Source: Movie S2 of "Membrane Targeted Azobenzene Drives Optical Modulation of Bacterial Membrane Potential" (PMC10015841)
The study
The authors put Ziapin2, a light-switchable azobenzene molecule designed to sit in membranes, on the Gram-positive bacterium Bacillus subtilis and use fluorescence microscopy to ask whether light then affects the cells' membrane potential.

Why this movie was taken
It is the repeated-stimulation experiment. Cells cultured with Ziapin2 and the dye TMRM are given a 10 s pulse of 470 nm light every 10 min, in an experiment described as 100 min long. The strain is not stated for this movie; wild-type NCIB 3610 is the paper's default. TMRM is a positively charged dye that accumulates more in cells with a more negative membrane potential, so brighter means more negative inside. The blue-cyan to white overlay appears to be TMRM, on a grey transmitted-light image of the cells (colours not explained in the paper). Single panel; the printed clock runs from 0 to 88 min over 178 frames, about 0.5 min per frame. The pulses are not visibly marked in the two frames checked. Scale bar 5 µm.

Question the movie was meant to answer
How does the TMRM signal of the cells behave over time during repeated light pulses, and is it alike in all cells?

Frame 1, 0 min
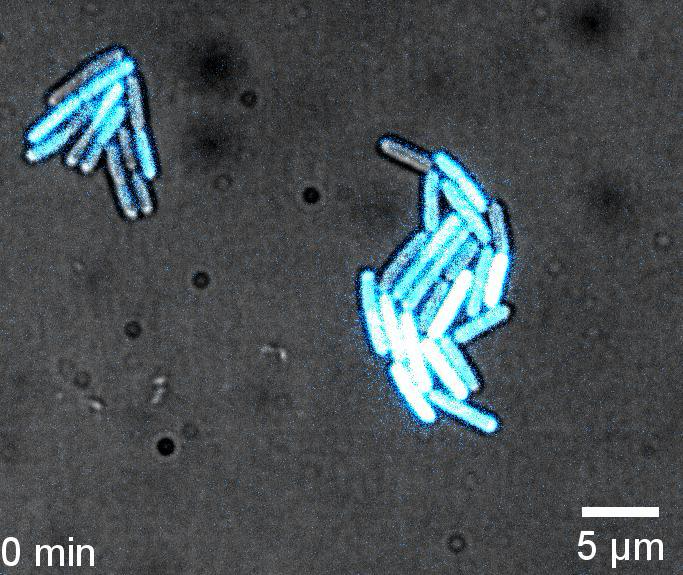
These are Bacillus subtilis rods growing as two microcolonies, a smaller one of about a dozen cells and a larger one of roughly twice that. Each rod is enclosed by one plasma membrane beneath a thick peptidoglycan wall. In respiring B. subtilis, the electron transport chain pumps protons outward and keeps the interior negative; this potential helps drive ATP synthesis and transport, while ion channels, notably for potassium, can shift it within seconds to minutes. TMRM follows the potential by accumulating in more negative cells, with a lag while the dye redistributes. Ziapin2 sits in the same membrane, where 470 nm light isomerizes its azobenzene. In neurons this alters membrane thickness and capacitance and so the voltage; the experiment asks what repeated pulses do in bacteria.

At the start the cells are already unlike one another. Many in the larger colony hold strong TMRM, some beyond the display's range, yet nearly unlabelled rods lie against bright ones, and the smaller colony is similarly mixed. Such sharp steps between touching, probably sister, cells suggest that each sets its own potential, although uneven dye uptake or efflux could contribute. Dim cells may be less polarized, but one frame cannot show whether these differences are stable or momentary.

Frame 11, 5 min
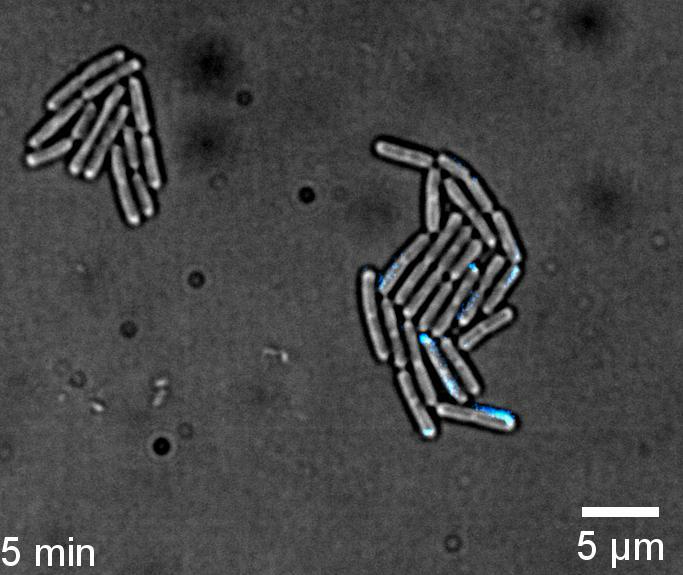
The cells lose nearly all their visible TMRM within about a minute and a half, and some regain it briefly, so their potential is probably swinging rather than settling. Both microcolonies drop together, the smaller one slightly ahead, and almost every rod is below the display's lower limit by 1-2 min; dark here means little dye, not no potential. At 3-4 min many rods in the larger colony brighten again, including the short rod projecting from its flank, while the smaller colony recovers only faintly; by 5 min nearly all are dim. The initial differences were therefore momentary: rods that were saturated at the start are about as likely as the others to brighten again.

The shared fall fits return from a more negative potential followed by dye efflux, perhaps the end of an episode begun before recording. A weak haze seen only in the first frame, and a jump of the field during the fall, could exaggerate its size and speed. The return argues against permanent bleaching alone. Uneven recovery suggests that each cell rebuilds its potential through its own proton pumping and ion fluxes. A bacterium this small should be isopotential, so patches at poles, some lying just outside the cell outline, probably reflect dye near the display threshold or imperfect image overlay. The rods keep intact outlines, which argues against lysis.

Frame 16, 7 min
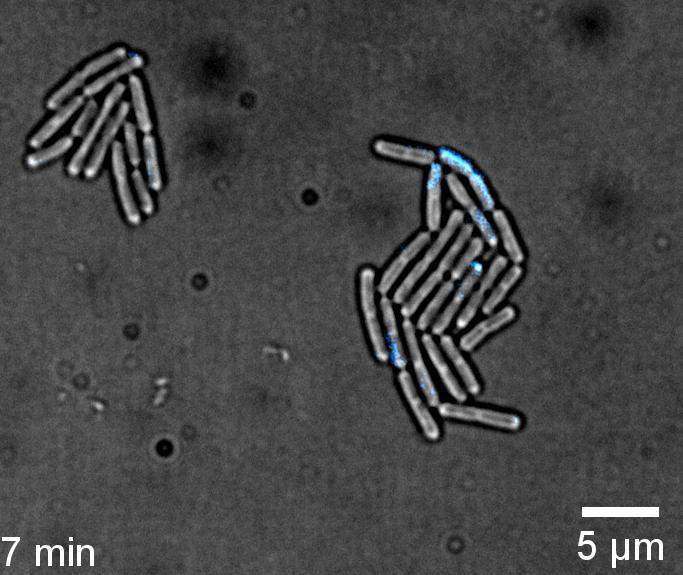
Individual cells now hyperpolarize briefly and out of step, each apparently on its own schedule. In the larger microcolony, the short rod projecting from the flank fills with TMRM at about 6 min and is dark again by 7 min, while rods along the upper edge brighten as it fades. Most flashes last roughly a minute or less. A shared light pulse or focus shift should affect neighbours together, so these flashes probably arise from each cell's own ion fluxes, perhaps potassium channel opening against continued proton pumping. The smaller microcolony shows only faint traces.

Several rods light along just one half with a sharp midpoint step, and in two of them the other half brightens as the first fades. These are probably sister cells already sealed off by a septum and electrically separate, so my display-threshold explanation may not cover every patch. The return to dark suggests the hyperpolarization is not sustained.

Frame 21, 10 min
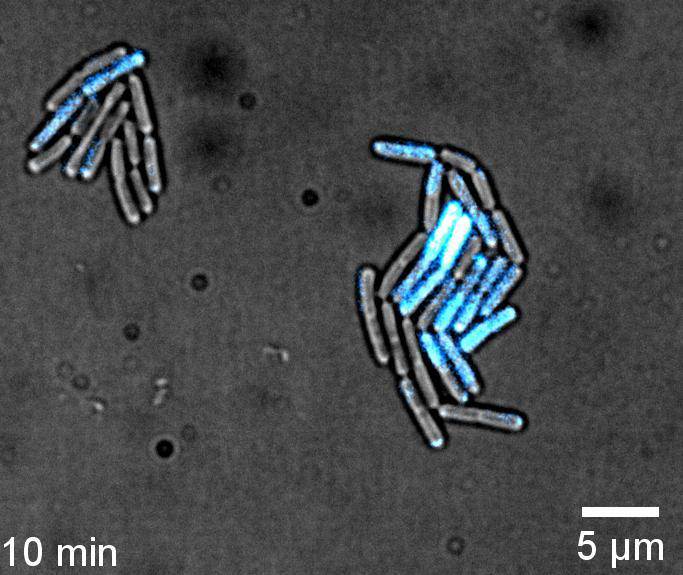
Nearly all the cells in both microcolonies now hyperpolarize together, unlike the scattered flashes before. TMRM surges within about half a minute around 8 min, peaks near 9 min and has fallen steeply by 10 min. The colonies do not touch, yet they reach half of their peak within a few seconds of each other, so a shared trigger such as a 470 nm pulse acting through Ziapin2 is likely, though no pulse is marked. The transmitted image stays equally sharp, and the signal far outlasts 10 s, so defocus or stray pulse light explains this poorly.

The cells share the onset but not the course. The uppermost rod of the larger colony fills late and still holds TMRM, while the upper-edge rods that flashed earlier have already emptied. Two central rods saturate and remain brightest. The leftmost long rod responds late and weakly: its upper half fills only at the peak, its lower half stays faint, and both are empty again by 10 min. Each cell's channels and pumps probably set its amplitude and recovery, with dye efflux adding lag.

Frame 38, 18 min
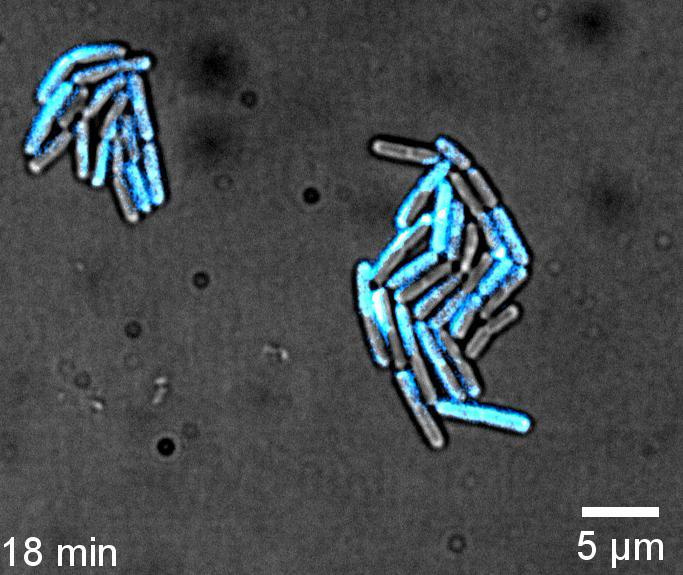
The two microcolonies hyperpolarize together a second time, about 10 min after the surge that began near 8 min. That spacing matches the pulse interval and strengthens the case for a light trigger, although two episodes cannot rule out an internal rhythm. Between surges, most cells empty of TMRM by about 11 min, some central rods after a brief second rise, then flash singly until 17 min; by 18 min signal has spread through much of both colonies.

The same cells do not lead each time. The uppermost rod and projecting flank rod, bright at 10 min, are still dark, while the bottom rod and the upper half of the leftmost rod, empty at 10 min, are among the first to fill. The bottom rod also joined the first surge, so what changes is timing rather than ability to respond. A cell's response therefore probably depends on its momentary ion gradients and channel state rather than a fixed dye load.

The two central rods divide by about 13 min, and their upper daughters flare while the lower ones stay mostly dark, supporting electrical separation by septa. One-sided rims may partly reflect image misalignment.

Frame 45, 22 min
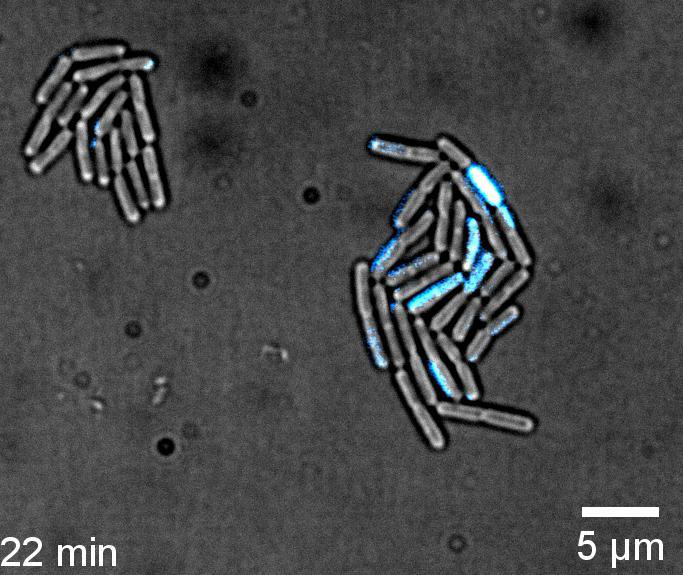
Nearly all cells complete the second shared hyperpolarization and then return to independent firing. TMRM peaks across both microcolonies at about 19 min, then collapses in most rods by 20 min, largely within half a minute. Dye can therefore leave quickly, so slow efflux explains less of the cell-to-cell difference than I suggested. The brief surge, like the first, looks like a transient ion flux that the cells rapidly reverse, perhaps potassium channels opening and closing.

The flank rod, still dark at 18 min, fills around 19 min and outlasts most neighbours, and the uppermost rod also joins partially. By 22 min the smaller colony is almost empty, while single cells in the larger one flash. The upper-edge rod joins the surge, empties, then refills to saturation by 22 min, so any refractory period in that cell is short. Several central rods that were weak at the peak now brighten, suggesting individual timing rather than a fixed inability to respond.

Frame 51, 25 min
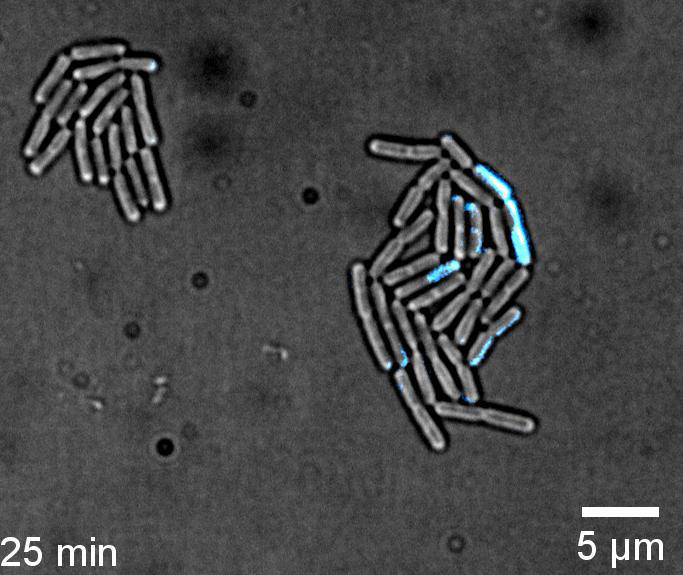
Between shared surges the cells keep firing alone, but how long each holds its hyperpolarization now varies widely. The central rods that were bright at 22 min lose most of their TMRM within about half a minute, whereas the upper-edge rod of the larger microcolony stays loaded through 25 min, so some episodes outlast the minute or so I gave for most flashes. Such cells probably keep a potassium conductance open longer or reverse it more slowly.

The rod next along that edge fills by 23 min, and its far half is bright by 25 min. In the flank rod one half leads, the other follows, and both peak near 24 min before fading. This could reflect shared state between sisters or local ion signalling, as potassium does in B. subtilis biofilms, but most other neighbours stay dark, so no wave spreads.

The smaller microcolony glimmers in a few rods at 23 min, then a single end rod flares at 24 min and empties by 25 min. With no colony-wide response, this fits the gap between pulses.

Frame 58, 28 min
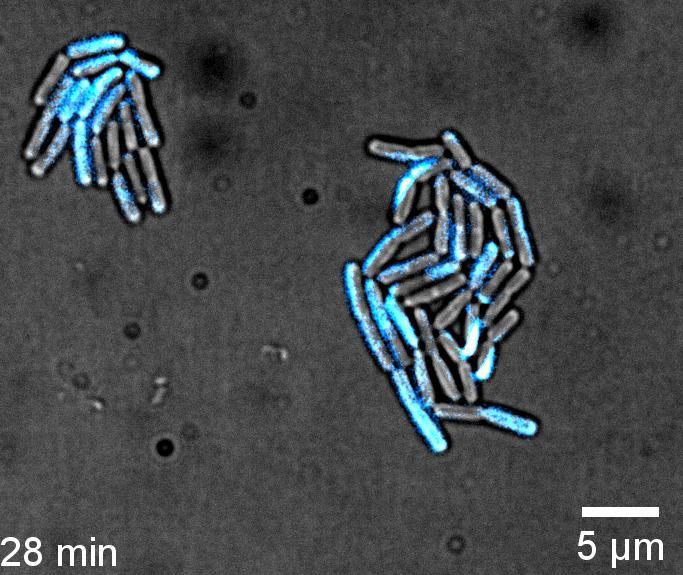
A third shared hyperpolarization begins, again about 10 min after the last. Both microcolonies take up TMRM within roughly half a minute at 28 min, and the smaller one goes from a few glimmering rods to more than half labelled. Onsets near 8, 18 and 28 min in separate colonies, against irregular firing between them, make an external trigger, probably the 470 nm pulse, more convincing than an internal rhythm.

Recent history may shape the early response. The upper-edge rod saturates at 26 min, is nearly empty by 27 min and has refilled only modestly so far, whereas the lowest rods, quiet just before, fill strongly. Yet some quiet central rods are still dark, so prior firing alone does not decide the order.

After its 24 min peak the flank rod fires again: its lower half brightens and remains loaded at 28 min while its upper half empties. This divergence supports electrically separate sisters, with potassium conductance or pumping probably recovering differently in each.

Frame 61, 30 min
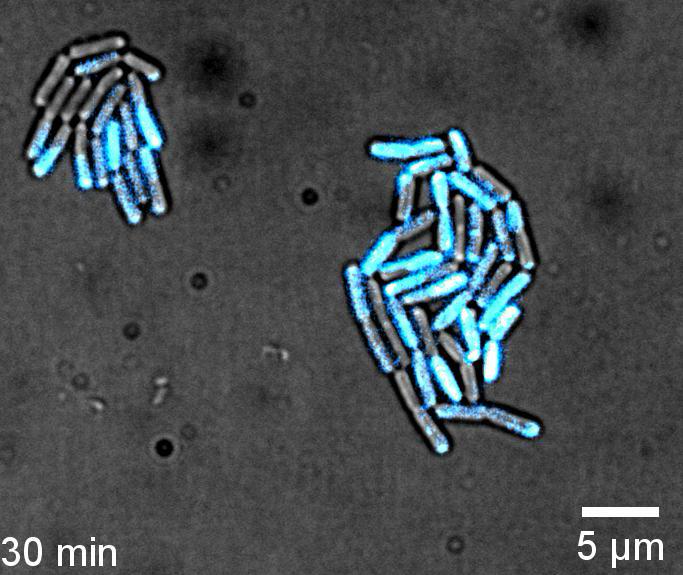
The third shared hyperpolarization peaks and begins to reverse, and each cell now looks like a brief pulse with its own delay. Almost every rod in both microcolonies holds TMRM at 29 min, yet by 30 min many that filled first are empty, including most upper rods of the smaller colony and much of the lowest-left rod of the larger one. Those still unlabelled at 28 min, such as the smaller colony's inner lower rods and the larger colony's central rods, now remain loaded. Probably a common trigger starts an ion flux, perhaps potassium efflux, that each cell terminates on its own clock.

The order is not strict: the flank rod's lower half stays bright throughout, while a short rod near the larger colony's base barely responds. The smaller colony's regional sequence could reflect lineage or local ion signalling.

The quiet central rods were mostly late, and the upper-edge rods go on to fill strongly after their earlier flash, which weakens the link between recent firing and response size.

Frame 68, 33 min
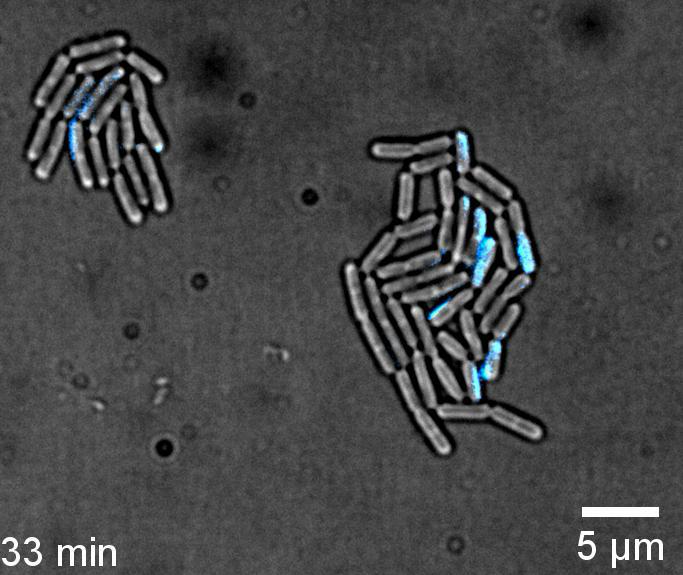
The cells end the third shared hyperpolarization and resume firing singly, repeating the sequence that followed the first two. Most rods in both microcolonies lose their TMRM within half a minute of the last frame, and few remain labelled at 31 min. The ion flux has probably been shut off or balanced, letting the dye leave.

New episodes then begin cell by cell. The upper half of the leftmost long rod, emptied after the surge, refills at 32 min and fades within half a minute, so it can fire again about a minute and a half after emptying. By 33 min, some central rods and a right-edge rod brighten instead, while the smaller colony shows only faint signal in a few inner rods.

The short basal rod I called barely responsive fills at 31-32 min, either as a very late response or an independent event. The flank rod's lower half stays labelled but dims, suggesting slower recovery there.

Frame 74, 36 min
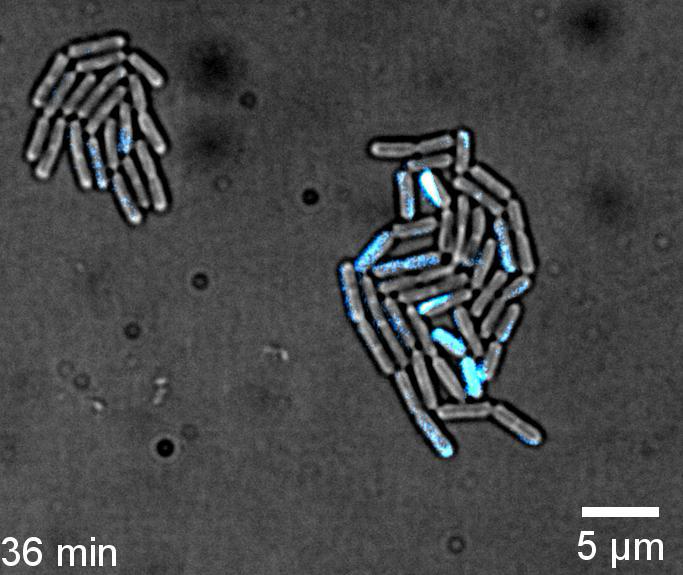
The cells stay in the independent phase, but more of the larger microcolony is now hyperpolarizing at once, with TMRM in about twice as many rods by 35-36 min as at 33 min. The onsets are staggered over two minutes and the smaller colony shows no matching rise, so this is not a fourth shared surge. Probably more cells have recovered from the last surge and can fire again.

Timing differs sharply between cells. The right-edge rod peaks at 34 min and empties within half a minute, whereas one central rod saturates at 34 min, holds its dye for over a minute and is only dimming by 36 min. Another central rod, bright at 33 min, empties, flashes again at 35 min and empties at once, so a single cell can fire twice about two minutes apart, without a pulse expected in between. Such repetition suggests an excitable ion flux, perhaps potassium, with cell-specific shut-off.

In the smaller colony, inner rods flare near 34 min, then fade as others glimmer.

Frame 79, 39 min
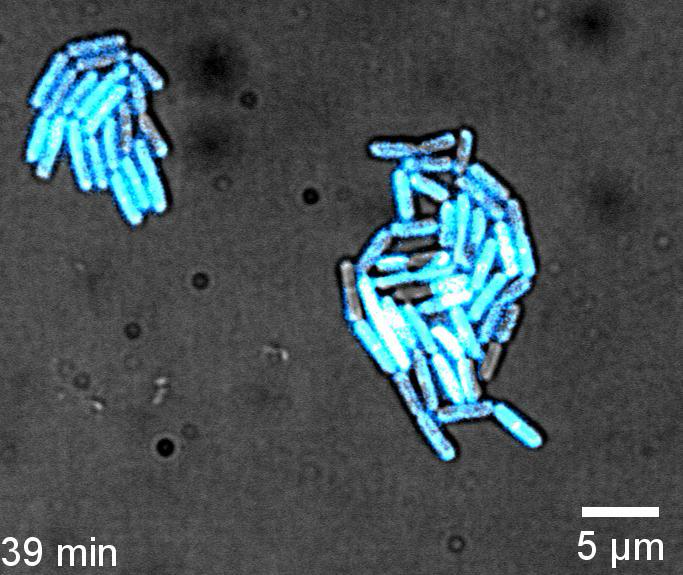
Both microcolonies enter a fourth shared hyperpolarization, again about 10 min after the last, so an external 470 nm trigger remains likelier than a free-running rhythm. The group of cells that built up by 36 min does not lead into it: most lose their TMRM by 37 min, before scattered rods brighten near 38 min and nearly every cell fills by 39 min, mostly in the last half minute.

Cells join at different points in their own cycles. The lower-left rods of the larger colony go from empty to saturated, whereas the short rod near its top, loaded since before 36 min, dims as the surge begins. The upper half of the leftmost rod fills at 38 min and is nearly empty at 39 min, just as its lower half fills, so these two halves are out of step; a spontaneous flash may have preceded its shared response. In the smaller colony lower rods now lead and upper rods follow, reversing the third surge's order; this weakens my lineage suggestion and favours momentary channel state or ion gradients.

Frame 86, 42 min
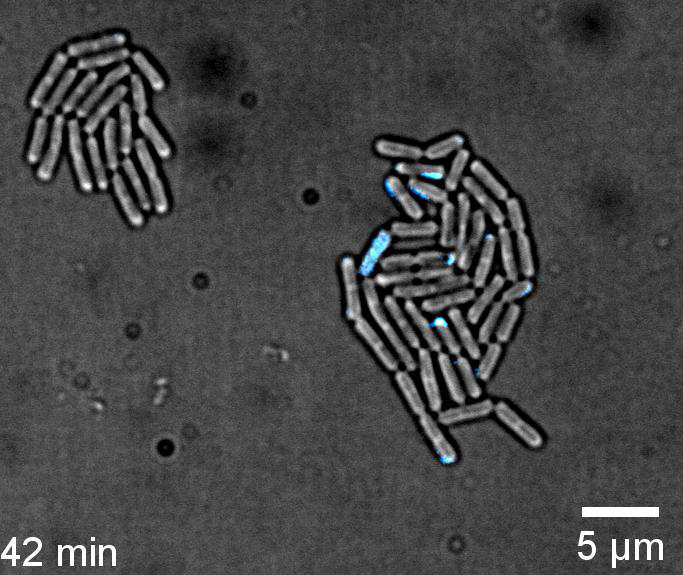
The cells end the fourth shared hyperpolarization about as quickly as they began it, and most are back at low TMRM within about a minute and a half of the peak. Each ends its episode separately: the inner left rods of the larger microcolony go from saturated to empty within half a minute by 40 min, while several central rods, unlabelled at 39 min, are only now filling. By 41 min nearly all have emptied, so whatever ion flux drives the hyperpolarization has probably been shut off or balanced in most cells.

The upper half of the leftmost rod refills near the peak, so its 38 min flash was probably spontaneous and did not block a second response within about a minute.

Independent firing then resumes. The short upper-left rod, empty at 40 min, refills by 41 min and stays loaded, whereas a basal rod, partly labelled since the surge, brightens fully and then empties within half a minute by 42 min. The smaller microcolony goes quiet. Remaining bright rims and wedges between cells may be partly image misalignment.

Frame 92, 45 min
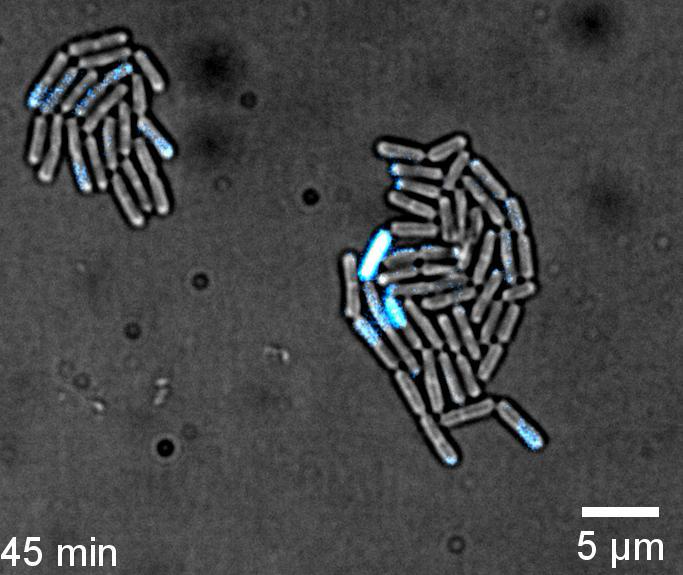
The cells are firing independently again, but a cluster in the upper and central part of the larger microcolony now hyperpolarizes almost together, without a pulse expected. TMRM fills these rods within half a minute around 43 min, persists to 44 min, then collapses as quickly by 45 min. The smaller colony shows no matching surge, only scattered flashes, so a field-wide trigger is unlikely. Local ion signalling, perhaps potassium released by active neighbours, could recruit such a cluster, but so could chance overlap, and many touching rods stay dark. Some signal lies along cell edges and gaps, probably image misalignment or tilted cells, making the count uncertain.

The short upper-left rod empties while the cluster is loaded, then refills to saturation as it collapses, with adjacent left-flank rods brightening by 45 min. Its loaded state at 42 min was thus one episode, repeated within about two minutes. Several rods of the smaller colony also fill partially by 45 min, showing they remain able to respond.

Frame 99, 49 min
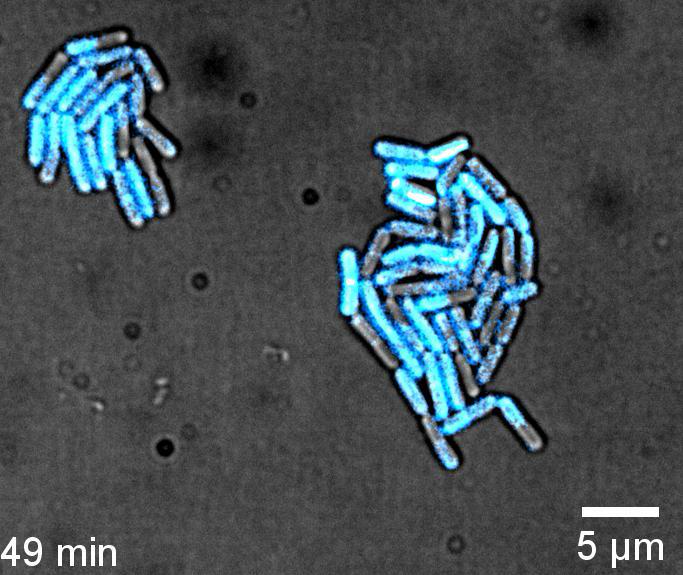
The cells begin a fifth shared hyperpolarization on the same roughly 10 min spacing, so the response to the probable 470 nm trigger shows no clear weakening. From 45 to 48 min they fire singly: the saturated short upper-left rod empties by 46 min, a basal rod flares and fades, and a few right-edge rods follow. Some rods lead near 48 min, then most of both microcolonies take up TMRM within the last half minute.

Recent firing again predicts participation poorly. The short upper-left rod is still mostly dark at 49 min, as a refractory cell might be, yet the basal rod, active until about 48 min, refills strongly. In the outermost rod at the base of the larger colony, the outer half fires at 46 min and the inner half at 47-48 min, but the inner half joins more fully. These sister compartments therefore probably differ in channel state or ion gradients, although dim cells may simply be late, as in earlier surges.

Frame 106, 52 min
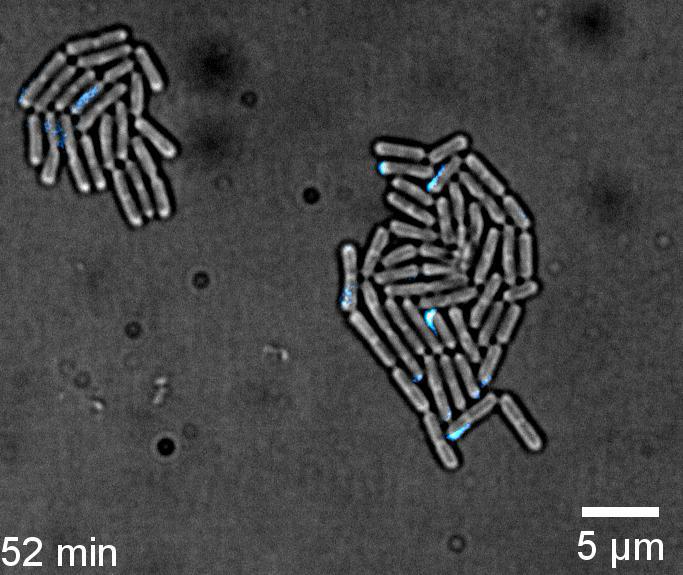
The cells complete the fifth shared hyperpolarization and reset almost together. Nearly all rods dim at 49 min fill within half a minute, so most were late rather than refractory. The larger microcolony saturates broadly by 50 min, with no sign of weakening, and by 51 min most of both colonies have emptied.

Early responders tend to finish first. Several lower rods of the smaller colony and two left-central rods of the larger one, loaded at 49 min, are already dark at 50 min while later neighbours peak. Probably each cell's ion flux, perhaps potassium efflux, shuts off a set time after it opens.

Single firing then resumes sparsely. The leftmost rod's lower half empties by 50 min while its upper half stays loaded, then refires alone near 51-52 min, again suggesting electrically separate sisters. A left-central rod also flashes for under a minute. A wedge between central rods persists unchanged without filling a cell, so it is probably misalignment or dye at the cell edge rather than a polarized rod.

